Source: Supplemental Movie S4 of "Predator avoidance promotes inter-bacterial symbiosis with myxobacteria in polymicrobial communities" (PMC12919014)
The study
The authors isolated mixed swarms from soil around plant roots, each containing a predatory myxobacterium and a companion bacterium (Microvirga). They sequenced them and used time-lapse microscopy to score what happens when predator cells touch other bacteria.

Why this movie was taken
It is a comparison without the soil swarm, using the model predator Myxococcus xanthus strain DK1622 and standard prey. DK1622 expresses GFP (green); E. coli DH5α expresses mCherry (red); both are overlaid on a grey transmitted-light image. The cultures were mixed and spotted on a nutrient-free TPM buffer agar pad (1% agar, with 2 mM calcium chloride); filming is after the spot dried. Single panel, 60x oil objective, stated as one frame every 20 s over about 2 h; no clock is printed. Scale bar 10 µm. White arrowheads were added by the authors to mark events of interest.

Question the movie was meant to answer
What happens to E. coli cells after M. xanthus cells contact them, how often, and how soon?

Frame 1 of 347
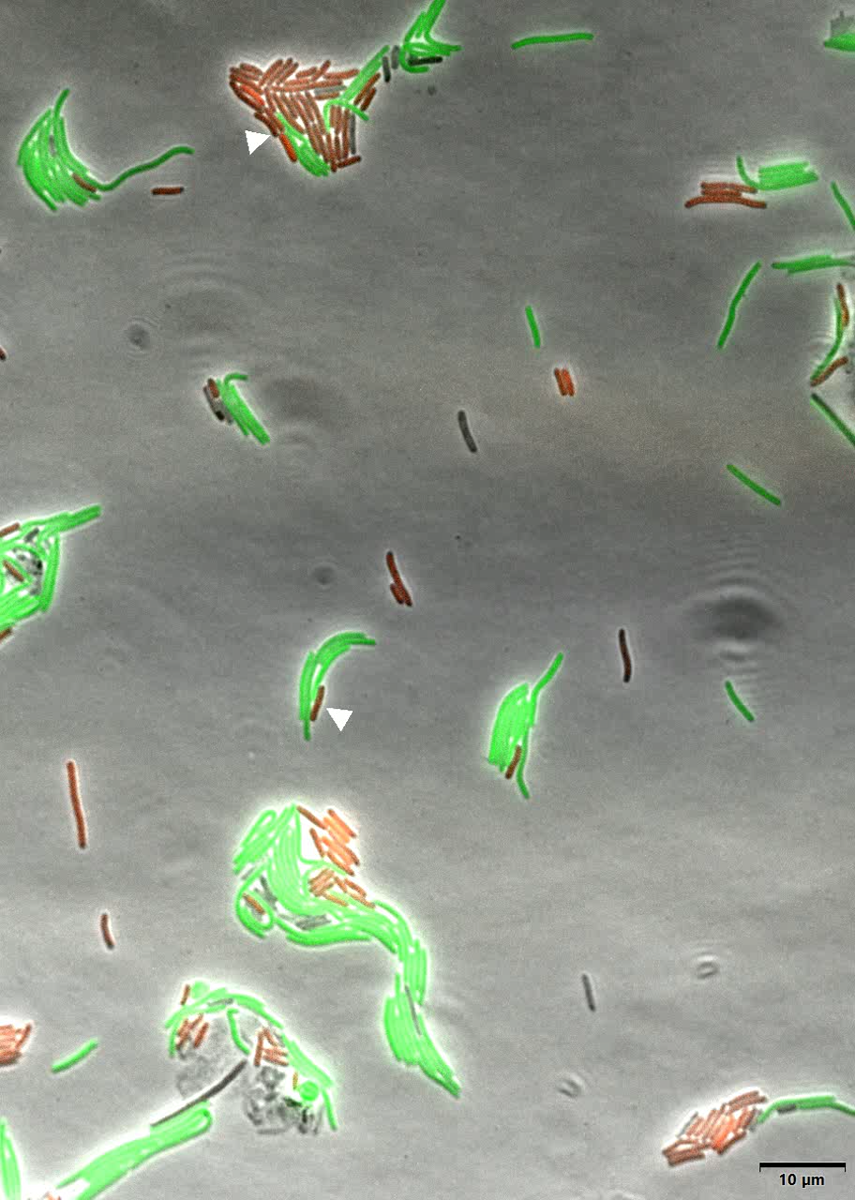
Two bacteria share a buffer surface without added nutrients, so for *Myxococcus xanthus* the *E. coli* are the main food. The GFP-labelled predators are long, flexible rods that, in other work, glide over surfaces singly by focal-adhesion motors or in groups by pulling on type IV pili. That work also shows they kill by touch: a predator pauses against a prey cell, assembles Tad-like (Kil) and needle-less type III-like machinery at the contact, and the prey's envelope fails, releasing nutrients. Cytoplasmic mCherry therefore reports prey integrity: a cell that is breached should lose it, perhaps leaving a grey ghost. The movie tests how often and how soon contact leads to this.

Predation is probably already under way, since the cells met before filming began. Most predators lie aligned in packs, a few alone; several packs press against or into *E. coli* microcolonies, and one small curved group flanks a single, still mCherry-positive prey cell marked by the authors. Grey rods and granular debris sit among predators, probably remains of earlier kills. Yet a few grey or dim rods lie apart from any predator, so missing mCherry alone does not prove killing: some may express it poorly or have died otherwise. Isolated mCherry-positive prey serve as untouched comparisons.

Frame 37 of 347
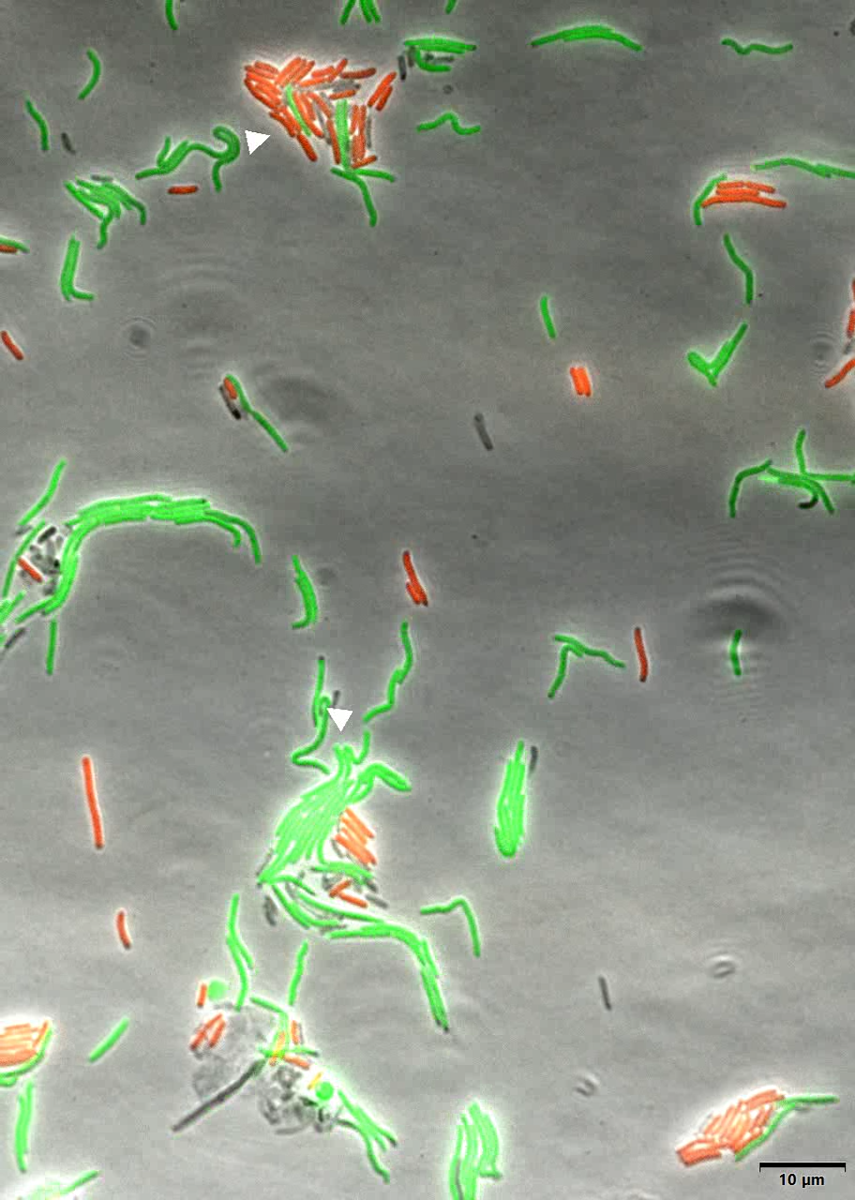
Killing by contact is now visible directly, and the loss itself is abrupt. The marked prey cell, already pressed against a small predator group when filming began, loses its mCherry within the first 20 s step and stays as a grey rod; because contact started earlier, its wait is unknown. A second prey cell, held at the edge of a nearby pack, keeps its mCherry for about 100 s and then loses it in one step around two minutes. A kept shape with lost cytoplasmic protein suggests membrane breach and leakage while much of the wall still holds. The predators then move off, leaving the marked corpse alone for a time before others pass, so breakdown of the remains lags behind killing.

In the large pack, more prey turn grey where predators press in, while neighbours deeper in the microcolony stay mCherry-positive. Contact does not always kill this quickly: prey in the microcolonies flanked by one or a few predators largely persist. Isolated prey also persist; their brightening is field-wide, so it is not a contact response.

Meanwhile, packs loosen into flexing single cells and streams, probably widening the search for prey.

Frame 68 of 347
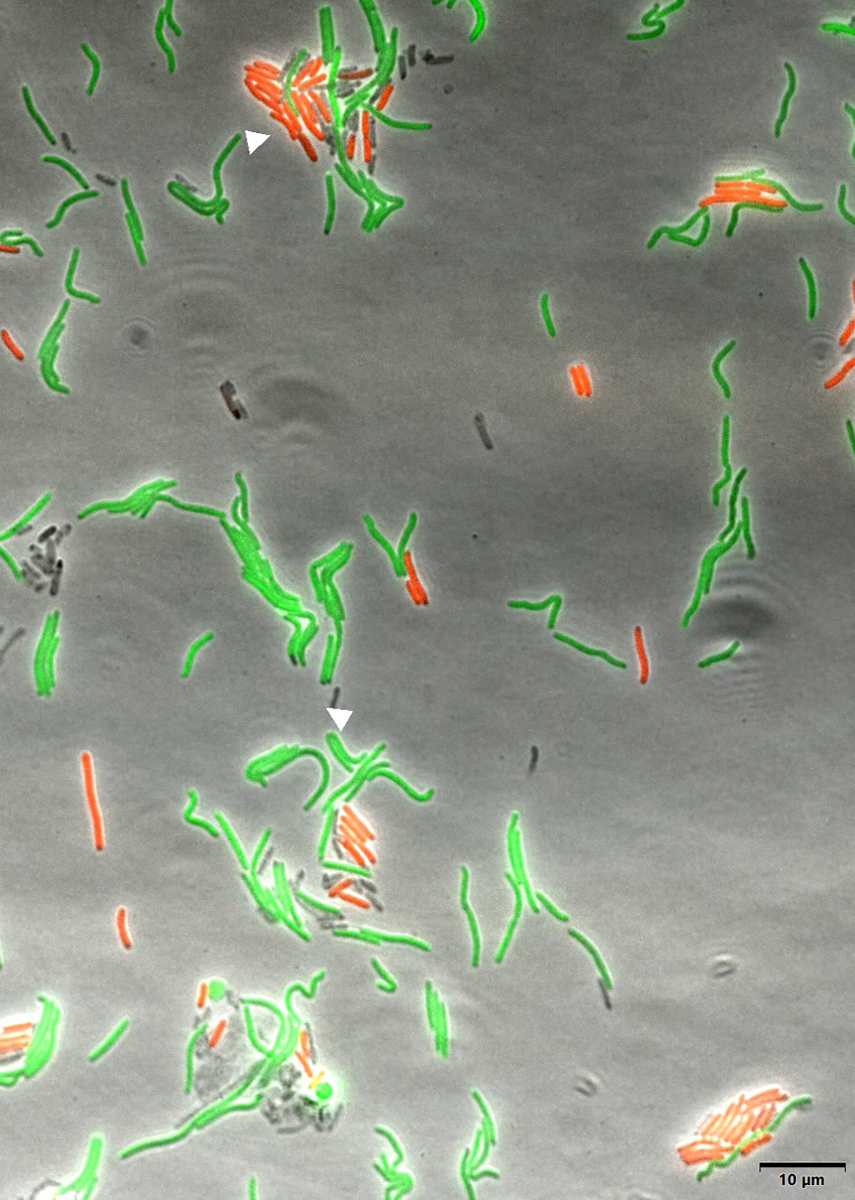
Killing continues, but its link to contact varies from cell to cell. A lone prey cell beside the small group near the upper marked microcolony loses its mCherry in a single 20 s step about 100 s into this interval, although no GFP-positive predator had come closer than about 1.5 µm since filming began. In other work the killing pilus averages about 0.4 µm (PMC12075869), so it would not bridge that gap; an earlier contact with delayed leakage, or another cause of death, is more likely. A curled predator later embraces the corpse. The last bright prey in the isolated clump, by contrast, goes dark within 40 s with a predator along it; that predator then leaves, as do most around the now wholly grey cluster beside the long stream. Cytoplasm is therefore lost well before cell shape.

A small prey group touched from early in this interval keeps its mCherry for about nine minutes, despite persistent contact with two or three predators. Touch alone is thus not enough; probably the killing machinery must also assemble and engage. In the upper microcolony, losses remain concentrated where predators push in.

The large pack splits into smaller streams, leaving several intact prey behind. Other untouched prey still retain mCherry, arguing against bleaching or a widely diffusing killer.

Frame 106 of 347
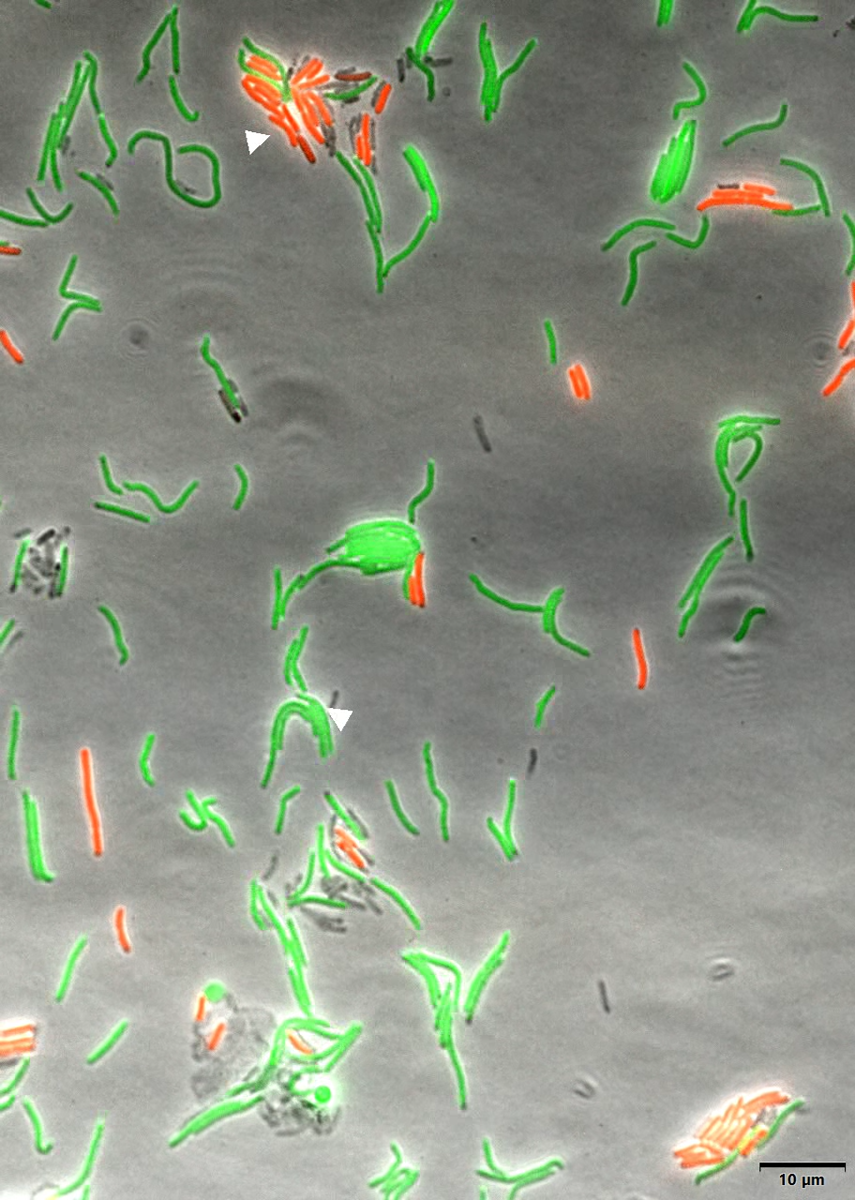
Killing works inward from the exposed edges of microcolonies, and contact outcome still varies widely. In the lower microcolony, where predators slide along the flanks and between cells, prey turn grey a few at a time: an outer cell first, then the lower group, whose last mCherry-positive cell goes dark within about two minutes near the end. Only a small core remains. The upper-right microcolony likewise leaves one short grey rod along the side its predators had lined, and most of those then depart.

The small prey group near the centre is the strongest counterexample. Two predator streams merge and pack into a dense raft against it, and a predator wedges between its cells and pushes one aside, yet all keep their mCherry for about 12 more minutes. Local predator number therefore does not guarantee killing; probably the contact must lie where the machinery can engage, or these prey resist it better.

The central marked corpse keeps its rod shape despite passing predators, while another predator settles on an old grey corpse, perhaps to feed. Untouched prey remain intact.

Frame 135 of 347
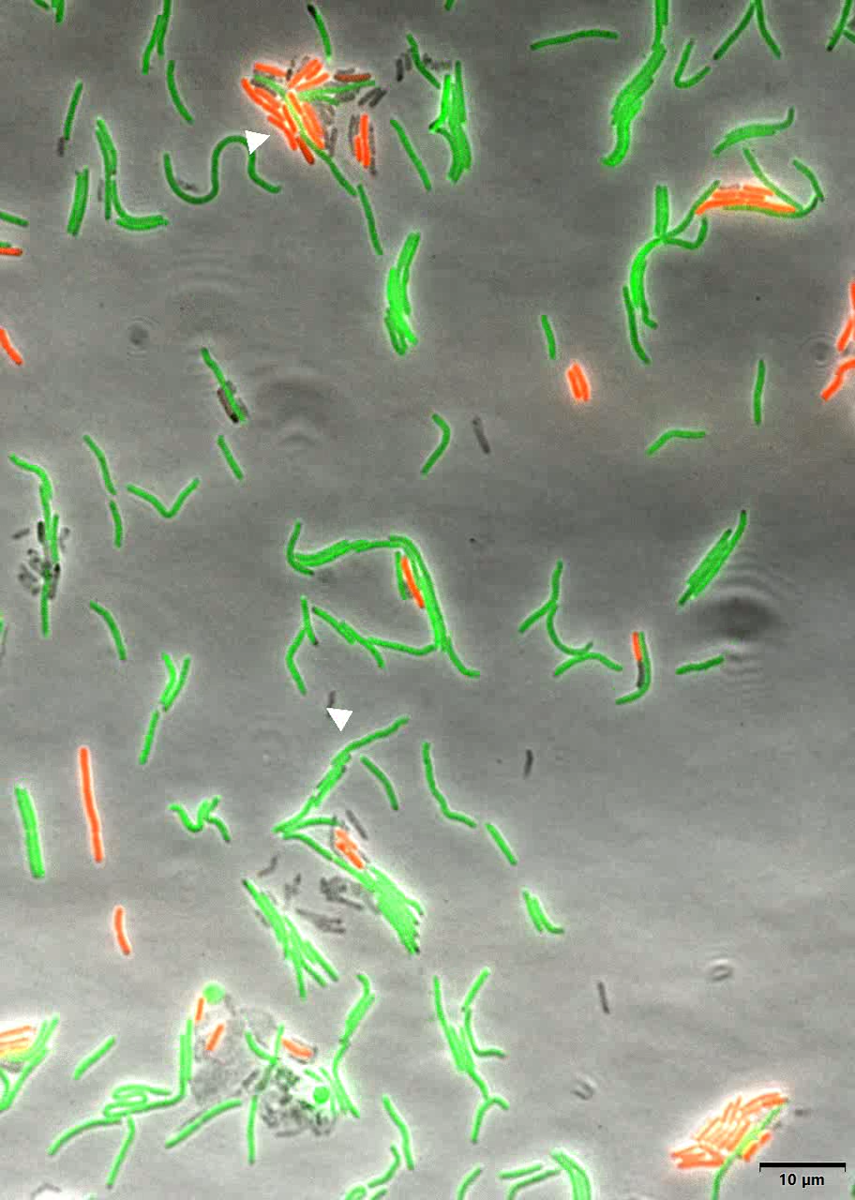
Contact killing now reaches a prey cell that had served as an untouched comparison. The isolated *E. coli* rod right of centre keeps its mCherry until a lone predator comes alongside; about four minutes later its lower half goes grey while the upper half stays bright. That sharp boundary suggests two daughters already sealed off by a septum, so that breaching one does not drain the other. It also shows that one predator can kill and that the damage is local. A nearby prey pair supports this, staying intact although a predator lingers a few micrometres away without evident lasting contact.

The central group finally loses a cell: as the raft folds around it, the smaller prey goes grey in one or two frames, nearly half an hour after predators first touched the group, and one long mCherry-positive cell is left as the raft unwinds into streams. In the upper marked microcolony, an outlying prey cell turns grey as predators sweep past, and at least one core cell beside a wedged predator follows near the end; most of the core persists, as do the heavily flanked upper-right and lower-right microcolonies. The central marked corpse still keeps its shape.

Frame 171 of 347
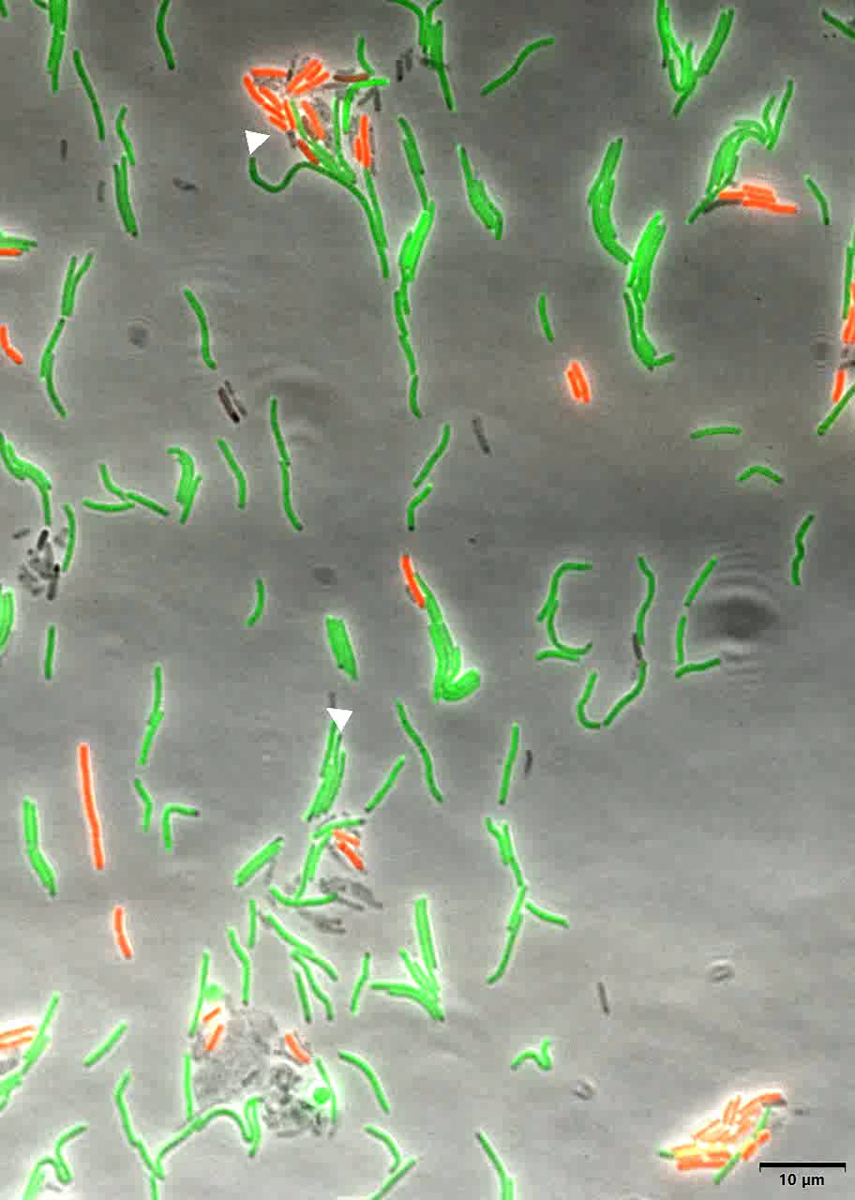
Killing proceeds cell by cell, and the half-killed *E. coli* rod right of centre shows this best: its remaining mCherry-positive half goes grey within about 40 s of the interval's start, with a predator still alongside and less than three minutes after its sister. Two separate losses support the earlier guess of daughters already sealed by a septum, each needing its own breach. The grey rod keeps its shape for the following ten minutes.

In the upper-right microcolony, predators bunch against one end, and the prey cell there loses its mCherry about five minutes into the interval; its immediate neighbours stay bright, again pointing to local damage rather than a spreading toxin. The upper microcolony loses several more core cells beside predators lodged between its rows, one of them about a minute in and another, a plump inner cell, near the end, so its core is shrinking from inside as well.

The isolated prey pair now provides a direct test of brief contact: the lone predator closes in, touches for about three minutes, then withdraws, and both prey keep their mCherry. Probably its killing machinery never engaged. The central resistant prey also persists as predators shift toward one end.

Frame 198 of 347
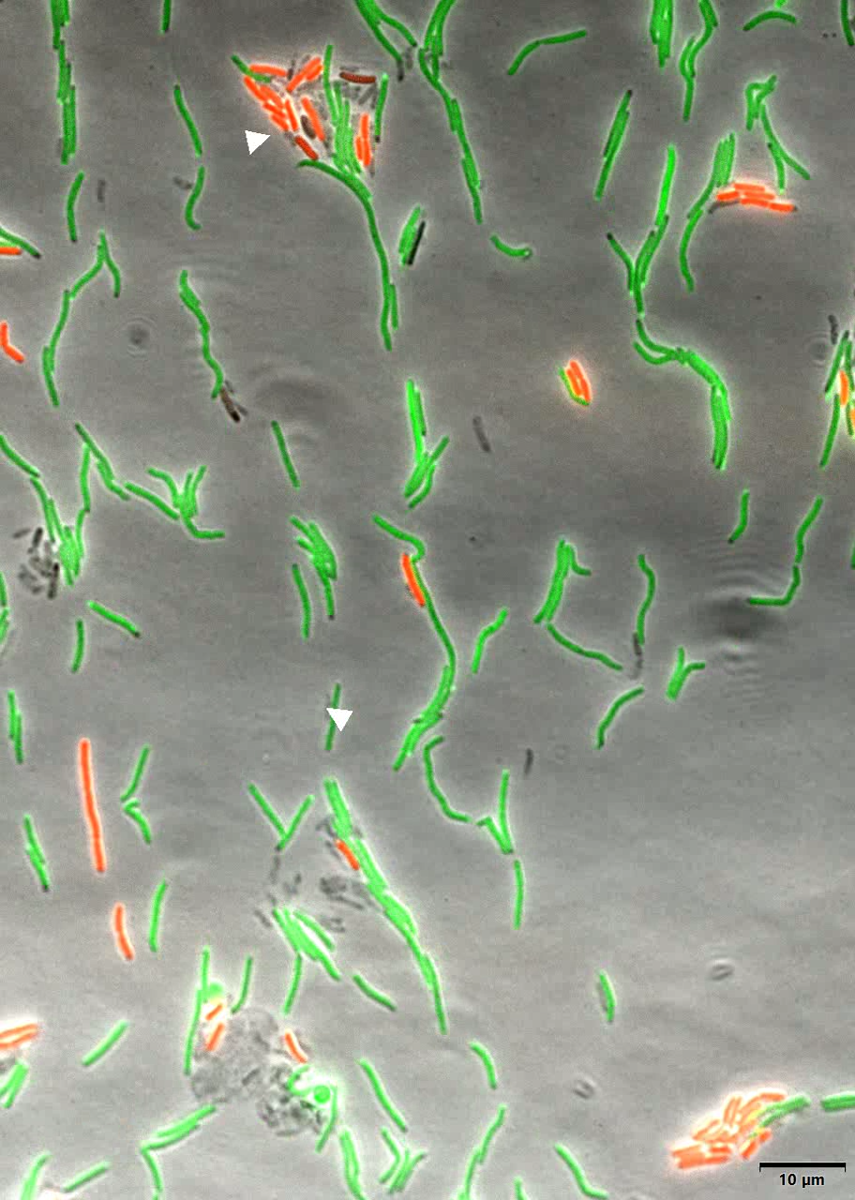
The lower microcolony has now nearly been consumed: predators slide along its flanks and over its upper end, and the remaining mCherry-positive core drops to a single cell after a little over three minutes, in one 20 s step. Grey rods lie where its neighbours were. That last cell then stays bright for more than five minutes despite a predator stream along its side, again suggesting that each prey must be breached separately.

The isolated pair strengthens the case against instant killing: a predator presses against it, leaves and contact resumes late, yet both prey keep their mCherry. Central, upper-right and lower-right prey also persist beside predators. In the upper microcolony, one cell of the upper fan goes grey about four minutes in, as a predator stream reaches that end.

A predator also dies. Below that microcolony, a bright *M. xanthus* cell lying in a raft loses its GFP within one 20 s step, just over two minutes in, and remains in place as a dark, stationary rod of the same outline, while the cell alongside stays bright. Its envelope has evidently failed much as a prey's does; the cause is not visible, and could be damage from neighbours or a spontaneous lysis.

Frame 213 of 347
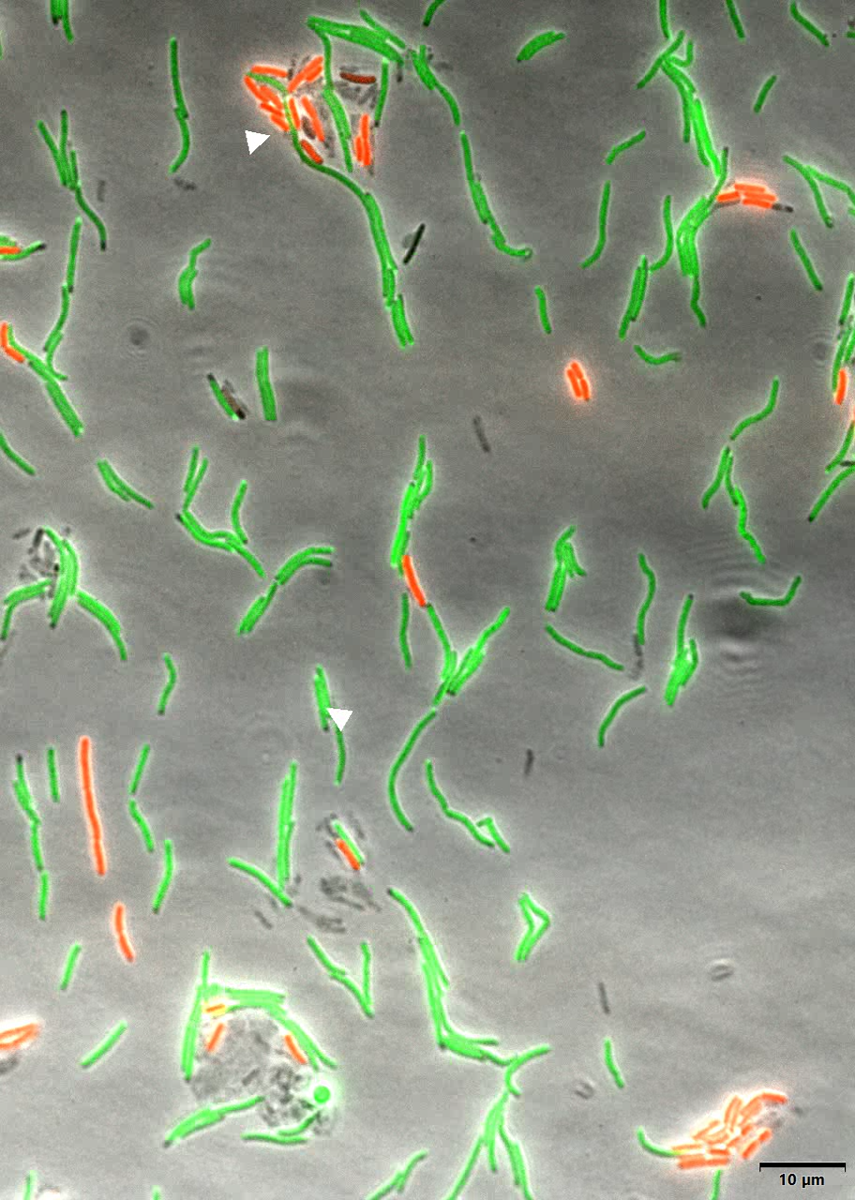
Over these five minutes, predator traffic far outpaces killing. The clearest loss is in the upper-right *E. coli* microcolony: the prey cell at its outer end turns grey in one step about 80 s in, after predators had worked around that side, while its neighbours keep their mCherry. The predators then gather at the opposite end, so this kill is again local.

The last prey of the lower microcolony, the central resistant cell and the isolated pair all stay mCherry-positive as predators slide along them, leave or are replaced. Total exposure may therefore overstate effective contact; probably each new arrival has to stop and build its killing machinery afresh.

Around the large mound of remains near the bottom, predators bend into an incomplete ring, perhaps following its edge or feeding on released material, yet the few bright prey there survive. The lysed predator below the upper microcolony, now exposed as its raft leaves, stays put as a dark rod, and a pale bleb swells from its side, as expected if membrane or cell contents escape through a local gap in the wall.

